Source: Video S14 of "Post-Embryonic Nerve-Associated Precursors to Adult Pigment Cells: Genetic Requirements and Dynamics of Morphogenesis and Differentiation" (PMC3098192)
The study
The authors ask where the precursors of adult melanophores (black pigment cells) reside in post-embryonic zebrafish, how these cells behave during the larval-to-adult transformation, and which genes they need. They use marker analyses, dye labelling, mutants and time-lapse imaging.

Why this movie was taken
It is one of a set following individual mitfa::GFP+ cells in the hypodermis, the layer between epidermis and muscle (myotomes) where the adult pigment pattern forms. The larva is wild-type, carrying Tg(mitfa::GFP): GFP (bright in this greyscale, single-panel movie) is driven by the promoter of mitfa, a regulator of melanophore fate, and marks the melanophore lineage and precursors shared with iridophores. In the paper's time-lapse method, isolated larval trunks are kept in culture medium at 28.5°C and imaged by epifluorescence every 20 or 30 min; which interval was used here is not stated. The caption gives about 14 h; there are 46 frames. A red arrow in the first frame marks the cell of interest. No scale bar or clock is visible in the frames supplied.

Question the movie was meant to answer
How does the marked mitfa::GFP+ cell behave in the hypodermis over the imaging period?

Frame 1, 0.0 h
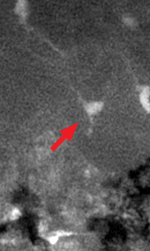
The marked cell is an mitfa::GFP+ cell of the pigment lineage, lying in the hypodermis between epidermis and myotomes while the larval pattern is being replaced by the adult one. Mitfa is a transcription factor that drives melanophore specification and survival, but its promoter is also active in precursors shared with iridophores, so GFP alone does not tell us this cell's fate. Other work places adult melanophore progenitors outside the skin, along peripheral nerves; a neural crest origin is very likely though not formally shown, and the cells can multiply or differentiate once they reach the hypodermis (PMC3098193). The movie asks which of these behaviours this cell shows over about 14 h.

At the start the cell looks undifferentiated but polarised: its compact, roughly triangular body contains no obvious melanin, one long, fine process runs toward another GFP+ cell, and a shorter, beaded one points the opposite way, toward the dark patches. Such processes could serve exploration, anchorage or migration, and a single frame cannot say which. Whether the long strand belongs wholly to this cell or partly to its neighbour is also unclear. The dark patches are probably melanin in existing melanophores. A very bright cell with a short process lies among them; it may be GFP+ or an iridophore, whose reflecting platelets can also shine in this kind of imaging.

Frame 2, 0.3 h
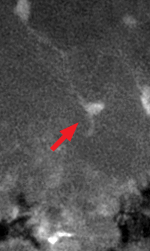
The marked cell holds its position over this first interval, with its body still compact and free of obvious melanin, so it has not yet begun to migrate, divide or visibly pigment. Its short process persists but now looks smoother, having lost the distinct bead near its tip. Cytoplasm or small swellings may have shifted along it, but the fine processes are blurrier throughout, so a slight focus change could explain this. The long strand still spans the gap to the neighbouring GFP+ cell, which suggests a fairly stable extension rather than a brief probe.

The larger change is among the dark patches, which have retreated and rearranged while the GFP+ cell bodies stayed put. If these are melanophores, melanosomes moving along microtubules could do this, as pigment in fish melanophores can redistribute within minutes. Whole-cell retraction seems less likely so quickly, but a shift in focus or in the tissue layer carrying the melanin remains possible.

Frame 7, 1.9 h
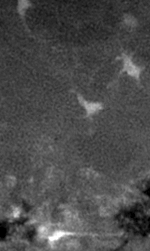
The marked cell is remodelling its processes while its body stays anchored, whereas a neighbouring mitfa::GFP+ cell migrates. The marked cell's arm toward the distant GFP+ cell becomes thicker and shorter, as if cytoplasm had moved into its base, and its opposite short process fades to a faint remnant. The long strand no longer spans the gap and leaves a stub on each cell, so I would revise my reading of a stable extension: it was probably contributed by both cells, although focus could hide a thin link.

The neighbour advances behind a leading process, mostly in one step between 0.6 and 0.9 h, then slows. It trails a tail that has largely withdrawn by 1.9 h, while its body becomes multipolar. This order suggests actomyosin-driven translocation followed by renewed exploration. Fine processes appear between it and the marked cell from 1.2 h, but contact and any signalling are unproven. The marked cell shows neither division nor obvious melanin.

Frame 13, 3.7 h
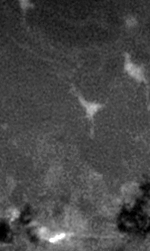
The marked cell keeps its body anchored while its processes turn over, so it is still exploring rather than migrating. The faint process facing the melanin patches grows back at 3.4 h and is longer by 3.7 h, which probably reflects renewed actin- and microtubule-based extension. Hair-thin strands again run from its opposite arm toward the distant GFP+ cell, clearest from 2.8 to 3.4 h. That weakens my earlier reading that the link was lost: it may have thinned or left focus, though I cannot tell whether the strands join.

The neighbour keeps advancing until 2.5 h, then turns back: by 3.7 h its body has returned to about where it lay at 1.9 h. It withdraws its short spikes and its process toward the marked cell, and from about 2.8 h extends a new one on the far side, back the way it came, becoming smoother and more elongated. The new process is out before the body backtracks, as expected of a true polarity switch. Contact-mediated repulsion could explain this, but so could undirected searching.

One melanin patch re-expands from about 2.8 h, probably through melanosome transport or melanophore shape change. The marked cell has neither divided nor visibly pigmented.

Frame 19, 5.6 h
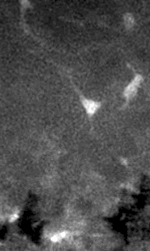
The marked cell still holds its body in place, but it reshapes its long arm from a thick, short stub, briefly forked at 4.4 h, into a slender strand by 5.3 to 5.6 h. This strand again appears to reach the distant GFP+ cell's process, so the link was probably never fully lost. The cell's body becomes more compact and its process toward the melanin fades, perhaps as cytoplasm is drawn back.

The neighbour reverses polarity. It stretches one process away until 4.4 h, then contracts by 4.7 h, leaving a GFP+ bead near the old tip that is gone by 5.0 h. By 5.3 h it sends a long process the opposite way, and by 5.6 h its body has shifted along it. This turn toward the marked cell's side weakens my contact-repulsion idea and favours undirected searching.

A separate small GFP+ cell appears near the melanin, on the opposite side of the neighbour from the bead. It is faint at 4.0 to 4.4 h and brightens in place without arriving from the side, so it is probably rising from deeper tissue into focus, or raising its GFP. At 4.7 h a hair-thin strand seems to run between it and the marked cell's short process.

Melanin spreads gradually in the patch nearer this cell, but nearly doubles in area in the other between 5.3 and 5.6 h, probably by melanosome dispersal. The marked cell has neither divided nor visibly pigmented.

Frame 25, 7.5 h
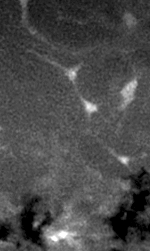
The marked cell has divided, showing that this mitfa::GFP+ cell is still proliferative. At 5.9 h its body rounds and brightens as its long arm almost disappears, consistent with mitotic rounding, which concentrates cytoplasmic GFP. By 6.2 h two bodies lie end to end along the arm's axis, and by 7.5 h their GFP signals add up to about what the rounded mother held, as expected if they share her cytoplasm. The compaction I noted at 5.6 h was therefore probably preparation for mitosis rather than routine remodelling.

The daughters then behave differently. One stays near the mother's site, while the other elongates along the old arm's path until 6.8 h, then gathers its body at the arm's former fork by 7.2 h. The retained fork may have served as a track or anchor. The thin strand still joining them could be a trailing process or a persisting cytokinetic bridge. Neither daughter shows obvious melanin.

The small cell near the melanin keeps brightening in place and now extends processes of its own, one toward the daughters and one the opposite way, as it would if it were settling into the hypodermis and starting to explore. The neighbour stays elongated, with little net movement.

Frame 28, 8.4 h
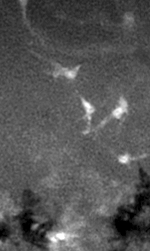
The two daughters now separate and polarise independently. The strand between them fades through 8.1 h and is interrupted by 8.4 h, so it has probably retracted or severed, though a link too thin to resolve could remain. The daughter at the old fork broadens along its arm toward the distant GFP+ cell at 8.4 h, as cytoplasm probably flows into a widening protrusion. Its sister sends a beaded process the opposite way, toward the melanin, in the last step.

The neighbour broadens at 7.8 h and probes with several fine processes. One then thickens while another fades, and the body shifts toward the winner, as expected when one leading process dominates. Its tip meets or crosses the sister's process; contact is unproven, and either cell could own the shared tip. The neighbour's lobed body has not split, so I see no division there.

The small cell near the melanin also repolarises, losing its process toward the daughters and strengthening the opposite one. Neither daughter has visibly pigmented.

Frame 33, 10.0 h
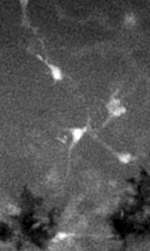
The sister daughter now migrates toward the melanin by moving its body down its own leading process. The process holds its forked tip while cytoplasm fills it from 9.0 h, and by 9.6 h the body sits at the tip, trailing a thinning tail. This suggests adhesion at the front followed by actomyosin contraction behind. By 10.0 h a longer, finer process probes ahead. The tip I called shared was therefore probably the sister's, as it stayed with her while the neighbour withdrew. Small GFP+ pieces beside her at 10.0 h could be a curled protrusion or shed fragments.

The other daughter leaves the old fork: between 8.4 and 9.0 h its body flows into the broad protrusion and shifts about one body width toward the distant GFP+ cell. It then retracts its protrusions and rounds by 9.0 h, and elongates the same way by 10.0 h without dividing or moving further. This probably reflects a single translocation step and repolarisation rather than mitosis, and the daughters are dispersing.

The neighbour shortens its process and becomes multilobed, perhaps after contact. The small cell reverses polarity again, growing a process toward the sister. Neither daughter shows obvious melanin.

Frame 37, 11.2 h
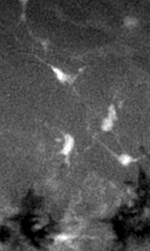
The sister daughter continues toward the melanin in another extend-then-pull cycle. Her long leading process persists at 10.3 h, then shortens and thickens at its base. Her body slides into it by 10.9 h, while her process toward the small cell disappears and a fine tail remains behind. By 11.2 h she is a compact, curved cell with only a stubby front, as expected after rear contraction. The curl beside her now seems joined to her body, favouring a protrusion over shed fragments.

The other daughter stretches into a spindle but barely moves. She keeps a slender arm toward the distant GFP+ cell, yet by 11.2 h the end facing away from that cell broadens and forks. She is therefore probing at both ends and has not yet committed to migrating along the arm.

The neighbour tapers toward the small cell's process, then moves its body that way by 11.2 h, when it looks two-lobed. This could be squeezing during translocation or early division; I cannot tell which. The small cell stays put and becomes multipolar. Melanin advances beside it from 10.3 h, then recedes. Neither daughter shows obvious melanin.

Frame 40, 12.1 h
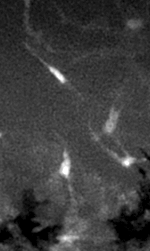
The sister daughter completes another extend-then-pull cycle toward the melanin. By 11.5 h her curl has gone and two protrusions compete at her front. At 11.8 h the one facing the melanin has lengthened while a broad side lobe persists. By 12.1 h that lobe is withdrawn and her body has moved into the winning process, leaving a tapered tail and a finer probe ahead. This suggests that one adhesive front captures the polarity machinery before actomyosin pulls the body forward.

The other daughter retracts her fork by 11.5 h and becomes a slim bipolar spindle, lengthening her arm beside the distant GFP+ cell's process. Her opposite thread approaches the neighbour, then fades; contact is unproven. Her body barely moves.

The neighbour's two lobes merge into one dimmer block, so the earlier shape was probably squeezing, not early division. It may be flattening or leaving focus. The small cell thickens its long process without following it. Neither daughter shows obvious melanin.

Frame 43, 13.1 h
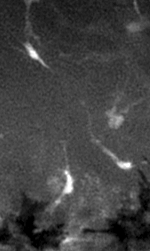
Both daughters are now translocating, in opposite directions, so the division is followed by dispersal. The daughter nearer the distant GFP+ cell glides along her slender arm from 12.1 h, covering about two body widths and ending beside that cell's process at 13.1 h with a tapered tail behind and fine forks ahead. Her long elongation therefore preceded committed migration. The other cell's process may guide her, but contact is unproven.

Her sister pauses while cytoplasm fills her leading process from 12.4 to 12.8 h, then moves her body into it by 13.1 h. Her new front bends toward one melanin patch and a thin tail remains, so she can steer between pulls.

The neighbour contracts into a compact, lobed body and branches away from the small cell, whose body stays put as its long process lengthens. From 12.8 h a GFP+ process from another cell reaches into view beyond the neighbour. A thin dark extension appears from one melanin patch by 12.8 h, probably melanosomes entering a melanophore process. It runs straight, alongside a fixed bright line that is probably the horizontal myoseptum, so that boundary may guide it. Neither daughter shows obvious melanin.

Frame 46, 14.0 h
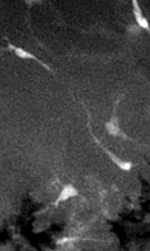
Both daughters keep migrating apart, but by repolarising rather than following fixed tracks. The daughter beside the distant GFP+ cell forks her front at 13.4 h and holds her place until 13.7 h, then the branch leading away from that cell's process wins. By 14.0 h her body has swung into it, trailing a tapered tail. This weakens my idea that the other cell's process guides her.

Her sister pulls her body toward the melanin by 13.4 h, then slows. Her tail withdraws by 14.0 h as she becomes triangular and sends a fine process to the patch edge, probably probing it.

The small cell stays anchored while its long process approaches the first daughter's tail; a faint link at 13.4 to 13.7 h is lost by 14.0 h, so contact is unproven. The neighbour briefly probes that process, then extends elsewhere. The other GFP+ cell whose process came into view at 12.8 h now follows with its body, showing that motility is not confined to the marked cell's clone.

The thin melanin extension is gone by 13.4 h. The marked cell has therefore divided and dispersed its progeny without visible melanisation; their fate remains open.

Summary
Pigment-lineage cells in the hypodermis can search, divide and redistribute before visibly making melanin. Until 5.6 h the marked mitfa::GFP+ cell stayed anchored while its processes grew, thinned and retracted. It rounded at 5.9 h and was two cells by 6.2 h, split along its long arm's axis; the daughters' GFP together matched the mother's. One daughter moved along that arm's path to the old fork by 7.2 h, shifted one body width further between 8.4 and 9.0 h, held there while probing, then migrated away with a tapered tail from 12.1 to 14.0 h. From 9.0 h her sister moved toward the melanin in repeated cycles: a process extended, the body slid into it and the tail withdrew. She slowed at the patch edge by 14.0 h. This pattern fits front adhesion followed by actomyosin contraction, although neither was labelled. Neighbouring GFP+ cells also repolarised or moved, so motility is not confined to one clone, and a small GFP+ cell came into view in place from about 4.0 h. Melanin retreated in the first hours, then re-expanded, most abruptly in one patch between 5.3 and 5.6 h, and stayed spread, probably through melanosome transport.

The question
The marked cell explores while anchored, divides once, and its daughters disperse without obvious melanisation, on courses about 110° apart that leave them nearly ten of the mother's body widths from each other. The movie answers the behavioural question clearly: the 0.0 and 3.7 h frames show anchored remodelling, the 5.9 and 6.2 h frames show rounding and division, the 8.4 h frame shows separated daughters, and the 11.2 and 14.0 h frames show dispersal. It answers only partly what this means for adult melanophores. The mitfa promoter is also active in iridophore-competent precursors, neither daughter reveals a fate, and this is one clone in an isolated trunk. Without a scale bar, I cannot give speeds.

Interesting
1. The daughters separate along the mother's long-arm axis, and one moves to its old fork. Pre-mitotic shape may orient division or leave an adhesive track. The alignment is clear, but causation is uncertain. Test: label spindle, membrane and matrix across many divisions, and ablate the arm beforehand.

2. A small cell appears near the melanin at 4.0 to 4.4 h and brightens in place for hours, well away from the bead the neighbour leaves at 4.7 h. It is probably emerging from the myotome into the hypodermis, though rising GFP expression would look similar. By 14.0 h its long process curves through the marked cell's original site, perhaps along a nerve or a remnant left by other cells. Confidence is moderate for emergence and for path reuse. Test: image nuclei, nerves and membranes in three dimensions from before the cell appears.

3. The sister slows and sends a process to the melanin edge, suggesting possible recognition of melanophores. Confidence is low, with one example. Test: ablate melanophores and track later approaches and fates.

